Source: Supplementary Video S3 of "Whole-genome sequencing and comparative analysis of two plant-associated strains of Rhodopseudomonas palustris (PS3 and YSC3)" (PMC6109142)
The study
The authors sequence two strains of this purple non-sulfur phototrophic bacterium isolated from Taiwanese paddy soils, PS3 and YSC3, and compare them with the reference strain CGA009. They look at genes and behaviours that may matter for colonising plant roots, including chemotaxis, cell motility and biofilm formation.

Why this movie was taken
It is one of three matching movies, one per strain, made to compare cell motility under a microscope. This one shows CGA009, the first sequenced strain of the species, used here as the reference. The sample was taken from a culture broth incubated for 24 h. There is a single panel with no fluorescent marker mentioned; the cells appear as dark rods on a grey background. The type of microscope, magnification, scale and frame interval are not given, and no clock or scale bar is visible in the frames supplied. The file has 164 frames, of which about 107 are distinct, so some repeat.

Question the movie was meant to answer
Do cells of this strain move in the broth, and if so, how and how fast?

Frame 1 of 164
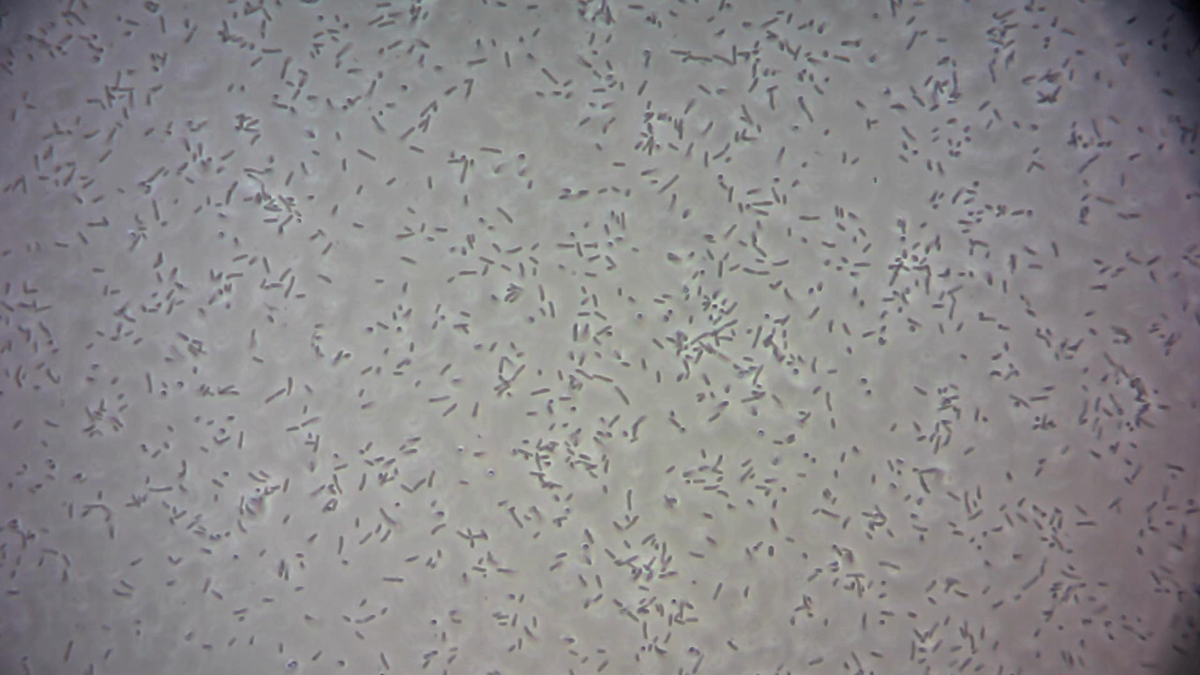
Rhodopseudomonas palustris CGA009 is a purple non-sulfur alphaproteobacterium, and this broth sample is a population split, in principle, between swimmers and settlers. In earlier work on the species, cells grow by polar budding: a mother cell extends a narrow tube and swells a daughter at its tip, and the new daughter typically leaves as a flagellated swarmer. The older cell tends to be sessile and can stick by one pole, building rosettes. Swimming depends on a rotary flagellar motor driven by ion flow across the membrane, while chemotaxis proteins bias its switching; both could help a soil bacterium reach roots. The movie asks whether this reference strain swims at 24 h, and how.

The culture is dense and the cells are mostly separate short rods, with the contrast coming from their refractive index. Some are paired end to end or bent in a V, which fits unfinished division or budding, although chance contact could look similar. Others gather in small, roughly star-like clusters, possibly pole-to-pole rosettes. The dot-like cells may be short daughters or rods seen end-on. Flagella are too thin to see here, and a single frame cannot tell swimmers from cells that are stuck or jostled by Brownian motion.

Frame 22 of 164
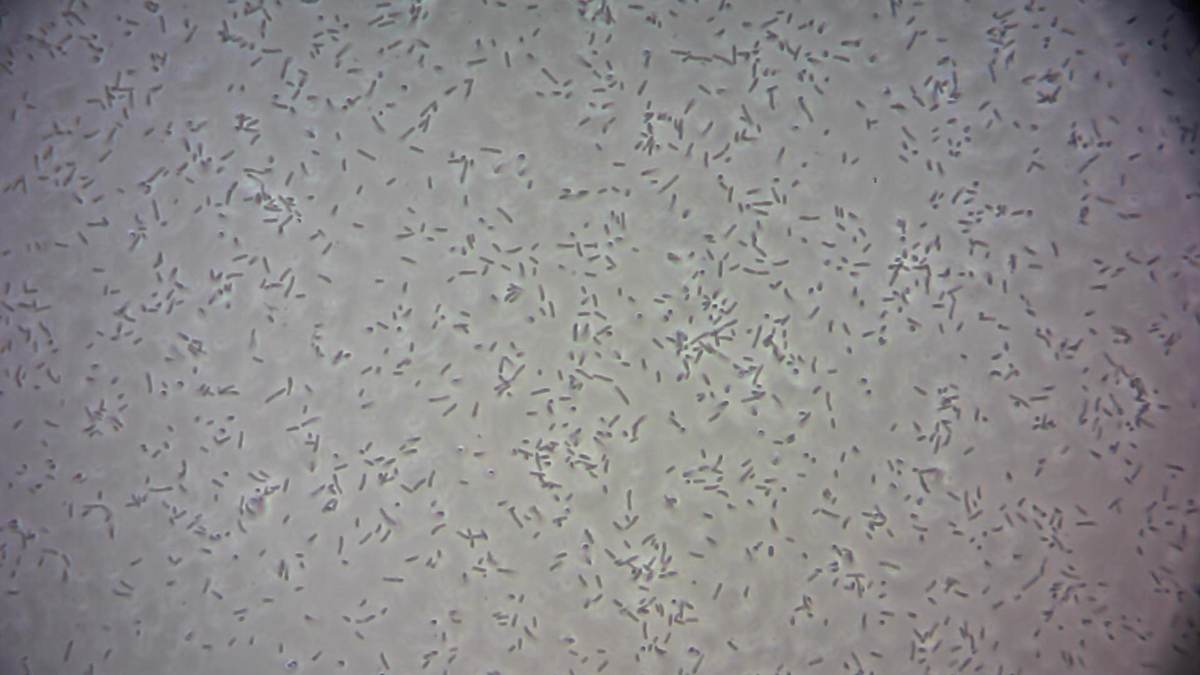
Almost all CGA009 cells in view are behaving as settlers: over this interval they neither swim nor visibly drift. Of roughly 1,200 rods, V-shaped pairs and cluster members, all but a handful keep place and angle, and I cannot follow any cell along a swimming path. In the matching movies of PS3 and YSC3, over a similar run of frames, swimmers cross one to several cell lengths and the cells that stay put jiggle or turn. The recording is therefore long enough to show both, and here it shows neither for most cells. Holding both place and angle suggests cells stuck to the glass, perhaps through surface adhesins, or pinned in a very thin film, rather than suspended cells with idle motors.

The exceptions are small. One lone rod rocks by about ten degrees about its own position, as a cell loosely held by the surface would under Brownian motion. The dot-like cells stay put, which fits rods standing on one anchored pole, though short daughters lying on the glass would look alike. Stillness here does not show that the strain lacks working flagella.

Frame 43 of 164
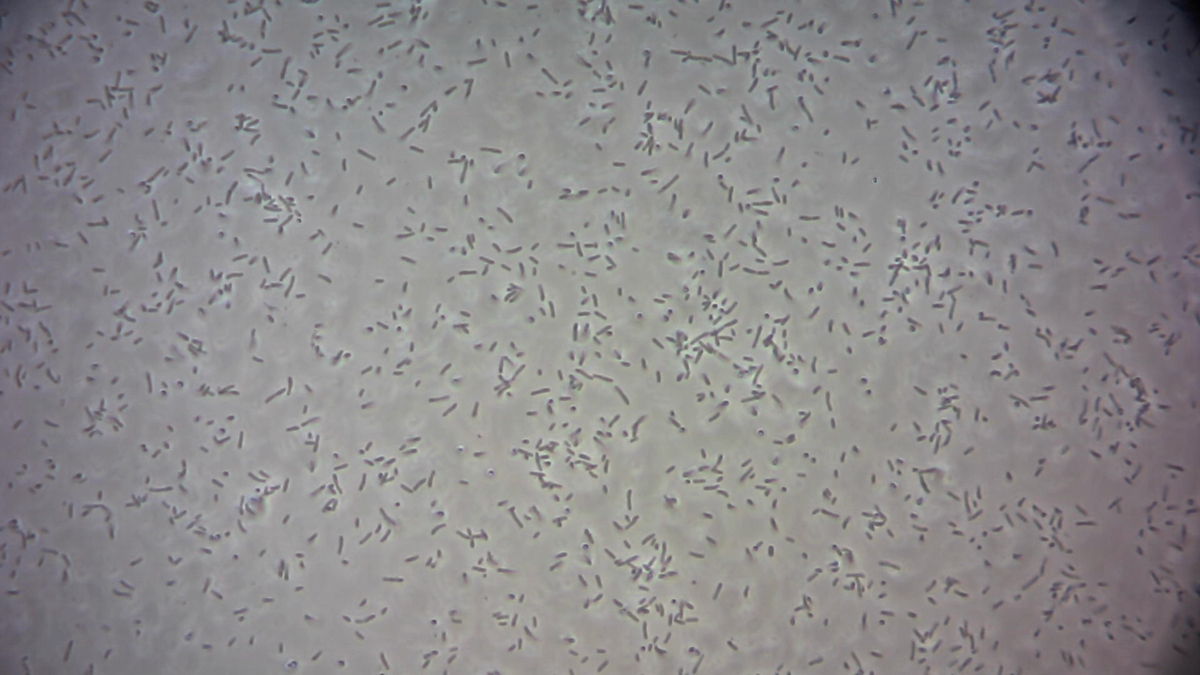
CGA009 remains a settled population over this interval, with no convincing swimming run. Separate rods, V-shaped pairs and the star-like clusters keep their places and angles, and the rods inside a cluster hardly swing against one another. A cell tethered to the glass by its flagellum with a turning motor should rotate about that point, and nearly all the lying rods stay still, so they are probably held along much of their length, by adhesins or simply by close contact with the glass. One lone rod is an exception: it rocks back and forth through about fifteen degrees without making a full turn, and a few other rods with a blurred end sway slightly. That looks like Brownian wobble of cells held loosely or at one pole, not a rotating motor. A standing, dot-like cell could still spin on its axis unseen.

Most pale, blurred patches between the sharp cells stay fixed, but at least one wanders slowly by about a third of a cell length while the rods near it do not move. It is probably a cell or particle suspended out of focus. Its slow, irregular path is Brownian rather than swimming, and so few wandering bodies suggest that the fluid close to this layer holds few free cells.

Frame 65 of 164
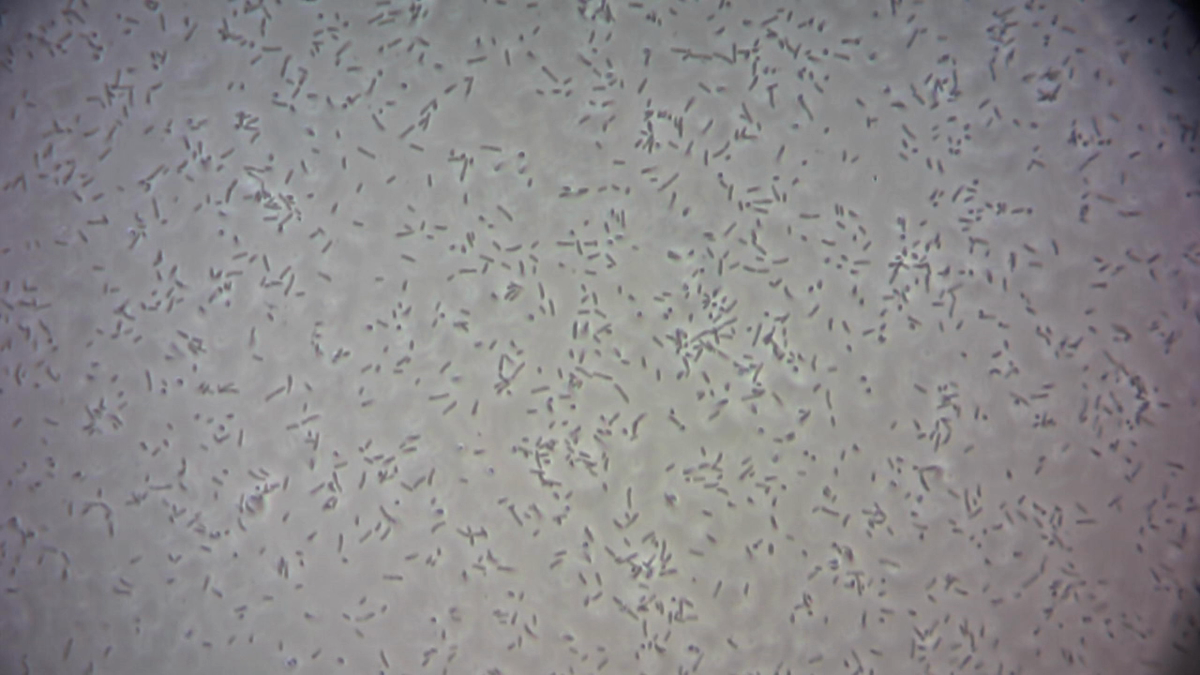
The attached CGA009 layer keeps its arrangement, with no swimming run and no cell that I can follow landing on the glass or leaving it. In the second half of the interval the whole layer trembles and shifts together by about an eighth of a rod length; every part of the field moves alike, so the slide or microscope was probably touched. Neighbouring rods, V-shaped pairs and the fan-like clusters come through with the same neighbours. A weakly held cell with a working flagellum might be expected to pull free or pivot, so either the hold is firm or the motors are absent or idle; these frames cannot separate those causes.

A few cells change in contrast or seem to tilt late in the interval. The blending of successive positions during the tremble explains most of this, so it is not good evidence for pivoting. One pale, out-of-focus body drifts by most of a cell length, much further than the layer moves, so it is probably suspended in the fluid and carried by Brownian motion or a slight current. The V-shaped pairs do not visibly separate, which is unsurprising if the clip lasts only seconds, since budding and division take hours.

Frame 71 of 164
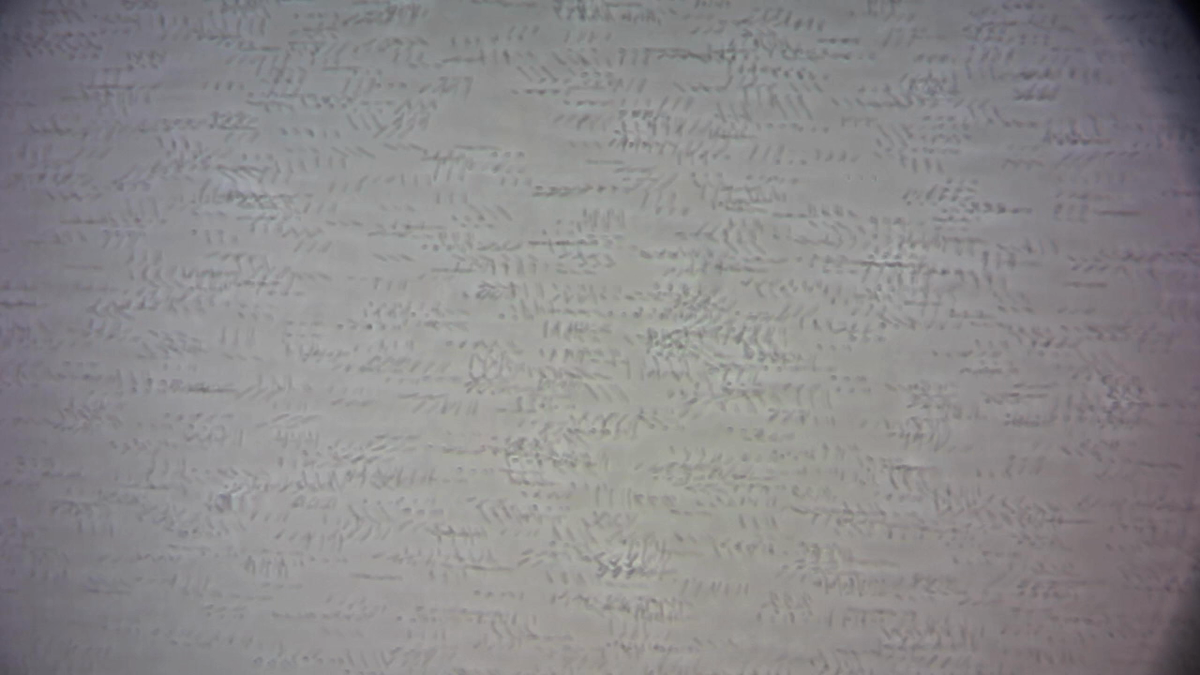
The CGA009 cells are not swimming here; the whole attached layer is displaced together, most likely because the slide, or perhaps the camera, was moved. Every rod becomes a row of parallel copies along the same axis, because the recording blends successive positions, and lone rods, V-shaped pairs and clusters all shift alike. Flagellated cells would run in many directions at individual speeds, while cells carried by flowing broth would be expected to tumble or to lag according to their height above the glass. Instead the rods keep their angles from copy to copy, as cells fixed to a moving surface would.

The lower cells smear before the upper ones, which is probably the camera reading out line by line, not a local burst of motility. The move shows that the layer travels as a unit, but it is a weak test of adhesion, since fluid in a thin mount is largely carried with the slide. It says nothing about motor activity, and individual swimming cannot be judged until the image settles.

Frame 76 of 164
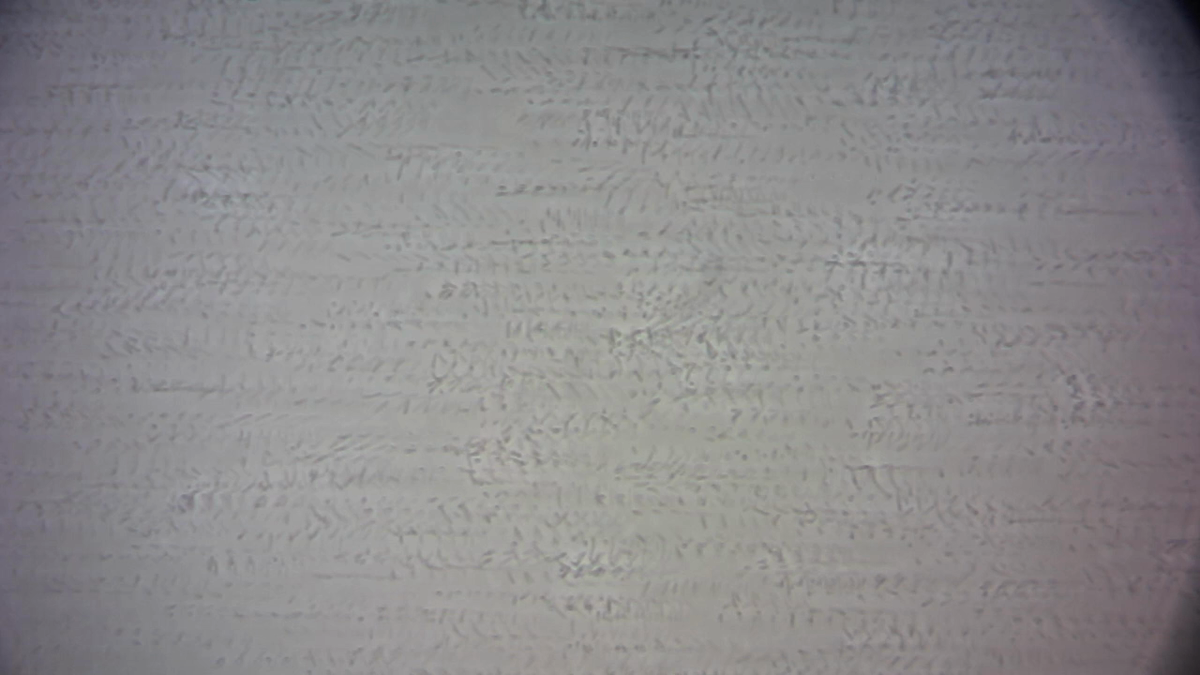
The CGA009 cells still show no swimming of their own. The settled population keeps shifting as one sheet in a single direction, by about two cell lengths, with the clusters, V-shaped pairs and lone rods all displaced by a similar amount and each rod's row of copies keeping its angle. Motor-driven cells would break this shared pattern with curved or crossing tracks at different speeds, and I can follow none. The blended copies are now fainter and more crowded, though, so a brief run or a small pivot could be hidden.

The rounded edge of the illuminated field stays where it was while the cells travel, so the slide probably moved under fixed optics. A shift of the camera would have carried the edge along with the cells. The fluid in a thin mount is largely carried with its glass, so this episode adds little about adhesion. The evidence for attachment still rests on the earlier steady frames, and motility has to be judged again once the image settles.

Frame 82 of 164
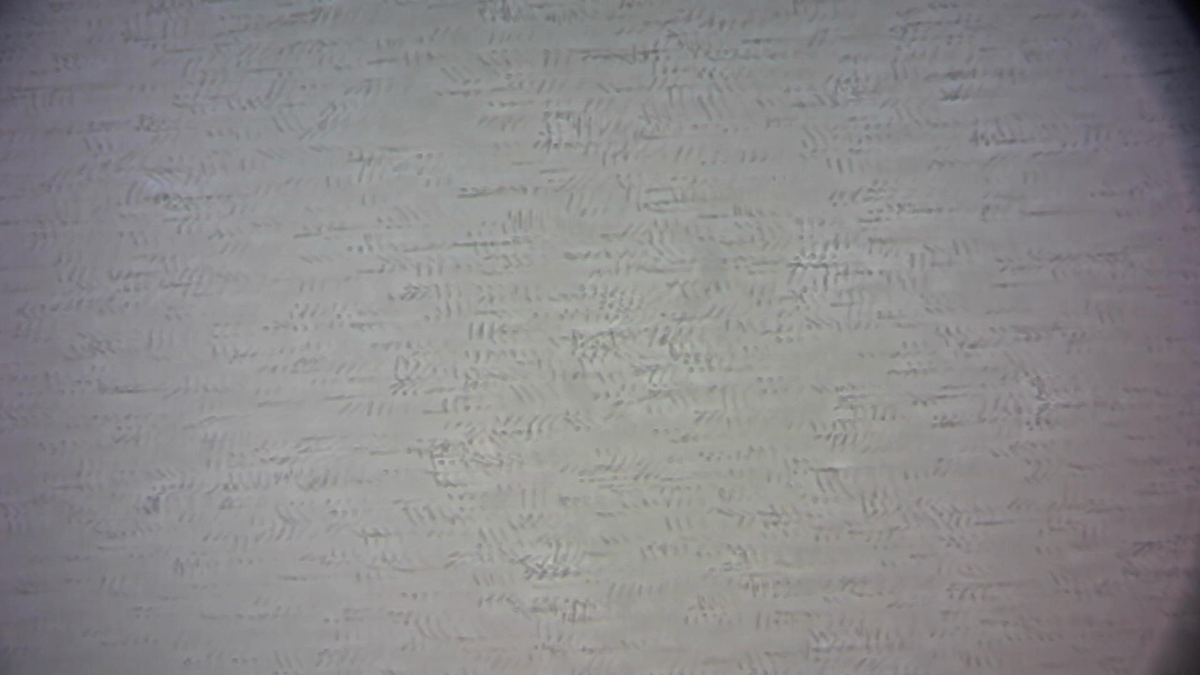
The CGA009 cells remain passive passengers, and no cell shows a swimming run of its own. The star-like clusters, V-shaped pairs and lone rods all shift the same way by about two cell lengths, and they keep their spacing. Each rod is again blended into a short row of parallel copies, so its angle holds while its position shifts. A working flagellar motor should make at least some cells outrun, lag behind or veer from their neighbours, and I can follow none, although the blending could hide brief runs or small pivots.

The edge of the illuminated field again stays fixed while the cells travel, which supports a moving slide over a moving camera. Slow drift of the whole broth is less likely, because suspended rods should turn and travel at different speeds with height. The intact clusters fit attachment, but a moving slide carries its fluid too, so this adds little proof.

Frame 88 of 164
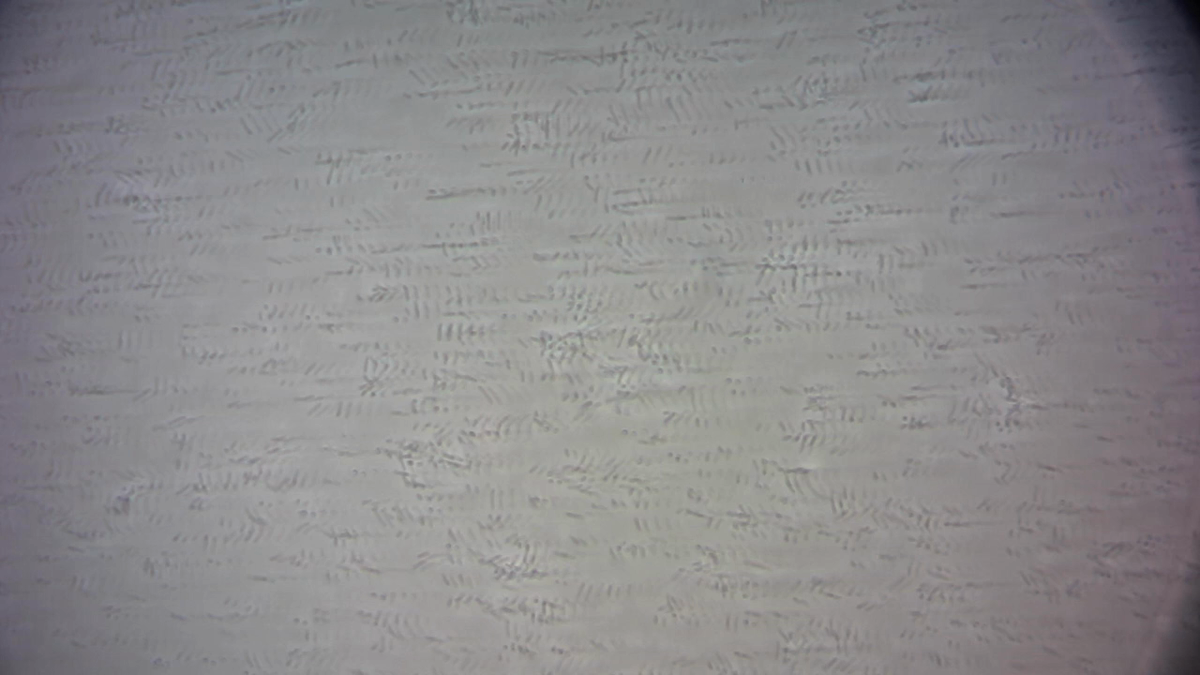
The CGA009 cells are still carried as one sheet, and no cell shows swimming of its own. Clusters, V-shaped pairs and lone rods all advance in the same direction by nearly the same distance, in similar steps, while the edge of the illuminated field barely moves. This supports the previous note's reading that the slide is moving.

The blended copies offer a crude motility test: a cell driven by its flagellum should leave a row that is slanted, curved or differently spaced from its neighbours' rows. The rows I can follow run parallel, and each rod keeps its angle. Runs faster than the blending can record, or small pivots, could still be lost in the crowded rows. The pale, out-of-focus patches keep pace with the sharp cells too, so the material above or below them shows no separate drift. That fits attachment, but also still fluid carried along with the slide. Whether the motors are absent, idle or held in check remains open.

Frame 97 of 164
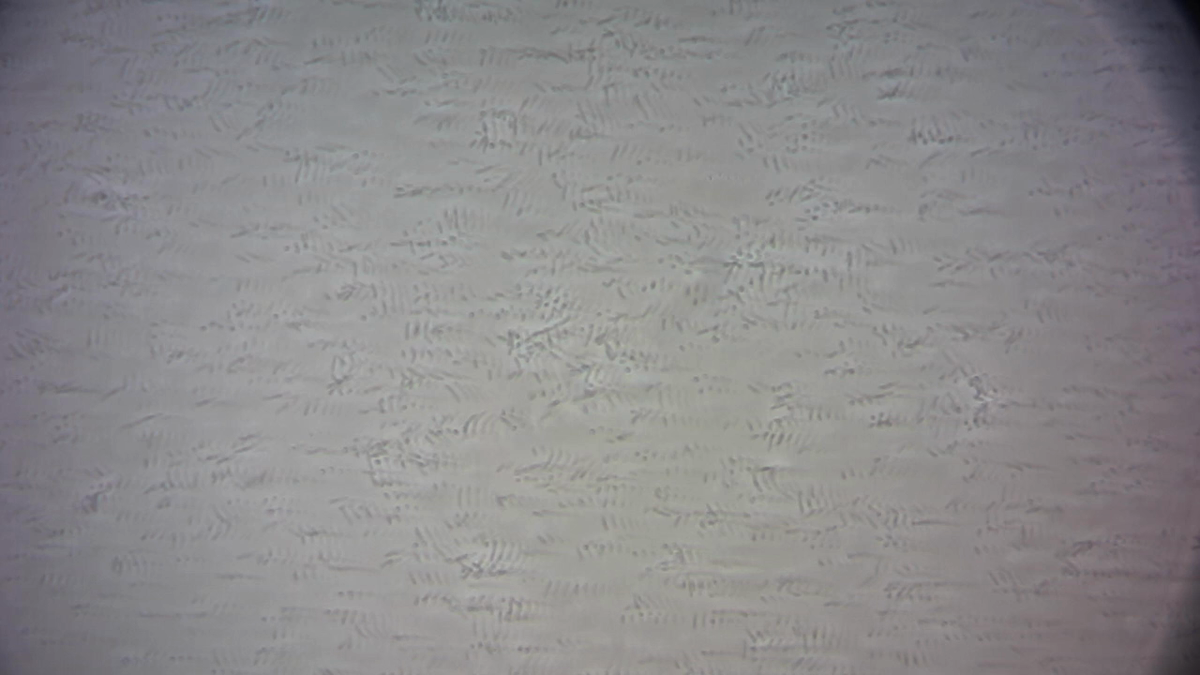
The CGA009 cells still show no swimming of their own, and the layer is again carried as one sheet. Clusters, V-shaped pairs and lone rods shift together by about two cell lengths, at a nearly steady pace in the same direction as before, keeping their spacing. A pace shared by every cell points to an outside push, since independent flagellar motors would differ in speed and would not drive all cells the same way.

Many rods' rows of copies are longer than this interval's net shift, because the recording keeps blending in older positions, so the rows alone are a weak test of motility. Matching whole groups of cells between frames is safer, and no group gains or loses a cell that I can follow. A few rows look fanned or crossed, but overlapping neighbours explain that as well as a pivoting rod would. Attachment remains plausible, and the state of the motors is still untested.

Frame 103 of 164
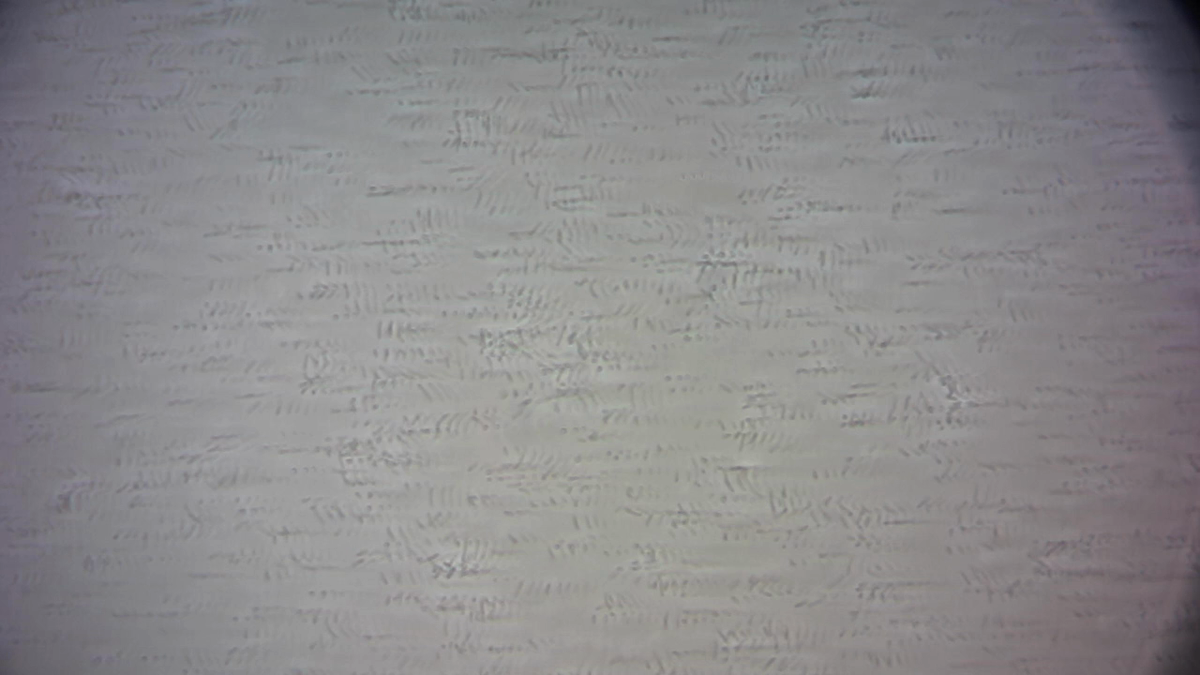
The CGA009 cells remain a passive sheet, with no swimming that I can separate from the shared shift. Clusters, V-shaped pairs and lone rods slip a further one to two cell lengths the same way, in nearly equal steps once repeated frames are set aside, while the edge of the illuminated field hardly moves. One steady speed for every cell is what a smoothly moved slide would give. The fan-like clusters keep their neighbours and spacing, so no member visibly leaves, although the blended copies could hide a pivot or a brief run.

Why any motors might be idle is open. Flagellar rotation needs an ion gradient, which purple bacteria can maintain by respiration or by light-driven electron transport. Oxygen probably falls in a crowded mount, but the microscope lamp might still power photosynthesis, so lack of energy is not an obvious explanation. Surface attachment, or cells without flagella at 24 h, fits at least as well; this interval tests none of these.

